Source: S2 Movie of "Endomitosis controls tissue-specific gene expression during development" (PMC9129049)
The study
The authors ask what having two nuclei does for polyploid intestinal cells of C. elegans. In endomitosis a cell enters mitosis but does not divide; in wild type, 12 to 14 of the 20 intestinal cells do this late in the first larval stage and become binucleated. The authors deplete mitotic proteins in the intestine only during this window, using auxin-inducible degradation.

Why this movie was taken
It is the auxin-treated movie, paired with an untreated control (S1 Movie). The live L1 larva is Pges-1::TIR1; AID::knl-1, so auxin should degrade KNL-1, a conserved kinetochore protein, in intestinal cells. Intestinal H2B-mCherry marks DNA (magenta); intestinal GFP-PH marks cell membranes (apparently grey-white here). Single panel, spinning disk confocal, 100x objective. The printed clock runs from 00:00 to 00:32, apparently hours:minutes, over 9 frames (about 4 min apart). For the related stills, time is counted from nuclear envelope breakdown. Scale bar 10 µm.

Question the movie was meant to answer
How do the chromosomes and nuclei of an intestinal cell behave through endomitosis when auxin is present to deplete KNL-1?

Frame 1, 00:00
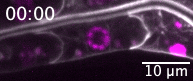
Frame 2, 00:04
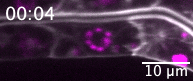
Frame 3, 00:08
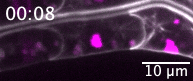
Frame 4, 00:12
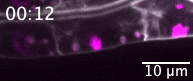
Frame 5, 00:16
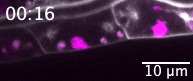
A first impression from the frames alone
GFP-PH strands and sheets link the lateral membrane to the presumed aster. Frames: thin strands radiate from a bright focus near the lateral membrane. A thick band joins the star to the base of that membrane at 00:08, and sheet-like membrane runs inside the cell beside it from 00:12 to 00:20. At 00:24 this has become a web along the membrane. Established knowledge: in one-cell C. elegans embryos, PH-labelled plasma membrane can be drawn inward as tubes at sites of cortical pulling when the cortex is weak. Inference: endomitotic gut cells may have a soft lateral cortex, so astral pulling draws in plasma membrane and does not only gather endosomes. An aborted ingression or an obliquely cut membrane fold are alternatives.

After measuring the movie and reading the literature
Membrane strands join spindle pole to gut-cell wall
In one worm gut cell attempting nuclear division without splitting, membrane-marker strands lie between a presumed spindle pole and the cell's side wall and fade as the nucleus re-forms, but the movie cannot tell pulled-in cell surface from internal membrane tubes or a fold.

No test of cause was possible. The movie has no microtubule, endosome or surface label, and four-minute frames cannot follow fast tubes. What follows separates what is seen from what is guessed.

Worm gut cells late in the first larval stage enter mitosis without dividing. In the bright neighbour of the featured cell, a star of membrane-marker signal sits beside the side wall. It is real: at 00:08 five rays of 66-133 counts stand over a cytoplasm of 29 with a spread of about 4, and it lacks the red signal of gut granules. Strands between star and side wall are clear at one of three poles, in seven of nine frames.

With granules masked, the signal beside the wall is 1.9-4.7 for seven frames, then 0.76 and 0.49 as the neighbour's nucleus swells. The wall itself stays sharp, so defocus is an unlikely cause. The featured cell's right pole rises from 0.35 to 2.0 and returns to 0.39 through its own mitosis, though there it is largely compact clusters. The single control shows a weaker rise, 0.2 to 1.06, and no clear web. So the structure goes with mitosis in the few cells seen; nothing shows it needs KNL-1 loss.

Several measurements go against pulled-in lateral membrane. Strands also reach the apical and basal faces. The "thick band" is as narrow as a membrane, occurs in one frame, and stops about a micron short of the star. With the animal in the same pose at 00:00, one bright line lies where two lie at 00:08, as a fold would give.

The nearest known result is membrane tubes pulled toward centrosomes in one-cell embryos (PMC2924899). They last a mean 2.5 seconds, 25 at most, and occur without weakening the cortex, so a soft gut cortex is not needed. In larval gut itself, PH-GFP labels recycling endosome tubules that depend on actin and microtubules (PMC4894640). I infer that an aster gathers these; that has not been shown in gut either. Centrosomes there lose their outer material after this division (PMC4215990), which fits the fading.

My reading, about even odds, is endosomal tubules at the pole plus one true membrane fold. Pulled plasma membrane as the main cause is about 0.28. The source paper does not discuss it. What is left as new is the setting, in two cells of one animal. Fast imaging with tubulin, RAB-10 or RME-1, and a surface label would decide.

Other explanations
1. Plasma membrane pulled in by astral forces (first reader), 0.28 as main cause. For: at poles, in mitosis; band at membrane brightness; a cusp in the lateral wall points to the star at 00:00; embryo precedent. Against: embryo tubes last a mean 2.5 s, at most 25 s, while structures are present in 7 consecutive 4-min frames, so they must be renewed or far more stable; central-cell stars collapse to compact clusters, as gathered organelles would; force and continuity untested. A weak cortex is not required: untreated embryos make 3.4 per posterior pole against 42 after nmy-2 RNAi.
2. Folded or oblique lateral membrane, or a contact in another plane: 0.15 for everything, about 0.5 for the band alone. For: common corner and similar width; one line becomes two; the control wall also looks doubled at 00:12 and 00:48. Against: does not explain radial strands or their fall at mitotic exit.
3. Aborted cleavage ingression, 0.03: lies between pole and side wall, not at the chromosome equator.
4. ER-type membrane round centrosomes or other, 0.04.
Autofluorescence and noise are excluded for star and strands; defocus is unlikely for the loss.
KNL-1 dependence cannot be judged: one dimmer control animal, and it also shows a weak rise.

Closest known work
NEAREST: PMC2924899 (opened by keyword): one-cell C. elegans embryos; PH::GFP tubes drawn from plasma membrane toward mitotic centrosomes, more after nmy-2 RNAi. Same: PH label, poles, mitosis. Differs: embryo, second-long tubes, continuity and force tested. Left as new: PH-positive strands at poles in larval endomitotic gut, seen in frames minutes apart.
PMC4894640 (opened by keyword): PH(PLCdelta)-GFP tubular recycling endosomes in C. elegans gut; no mitosis.
PMC4978527 (opened by keyword): ascidian epidermal invagination toward a centrosome, in interphase, gone before the spindle forms.
PMC4215990 (opened by keyword): gut centrosomes lose pericentriolar material after the L1 nuclear division; no membrane imaging in the passages read.
PMC6163544 (abstract only): RAB5 vesicles at spindle poles in mitosis.
PMC13380966 (abstract only): ER-derived reticulum round embryo centrosomes.

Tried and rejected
Path-continuity test: null shares the strands; not used. Granules: rejected for the star and masked in the rerun. Noise: rejected. Defocus as the cause of the loss: unlikely, since the lateral membrane stays sharp. Band wider than a membrane: rejected. Lateral-only connection: rejected. Absence from control, suggested by the unmasked measure: withdrawn after masking showed a weak rise. Auxin against control amplitude: not informative (one dimmer control animal). Ten literature searches found no report of PH-positive asters in gut.

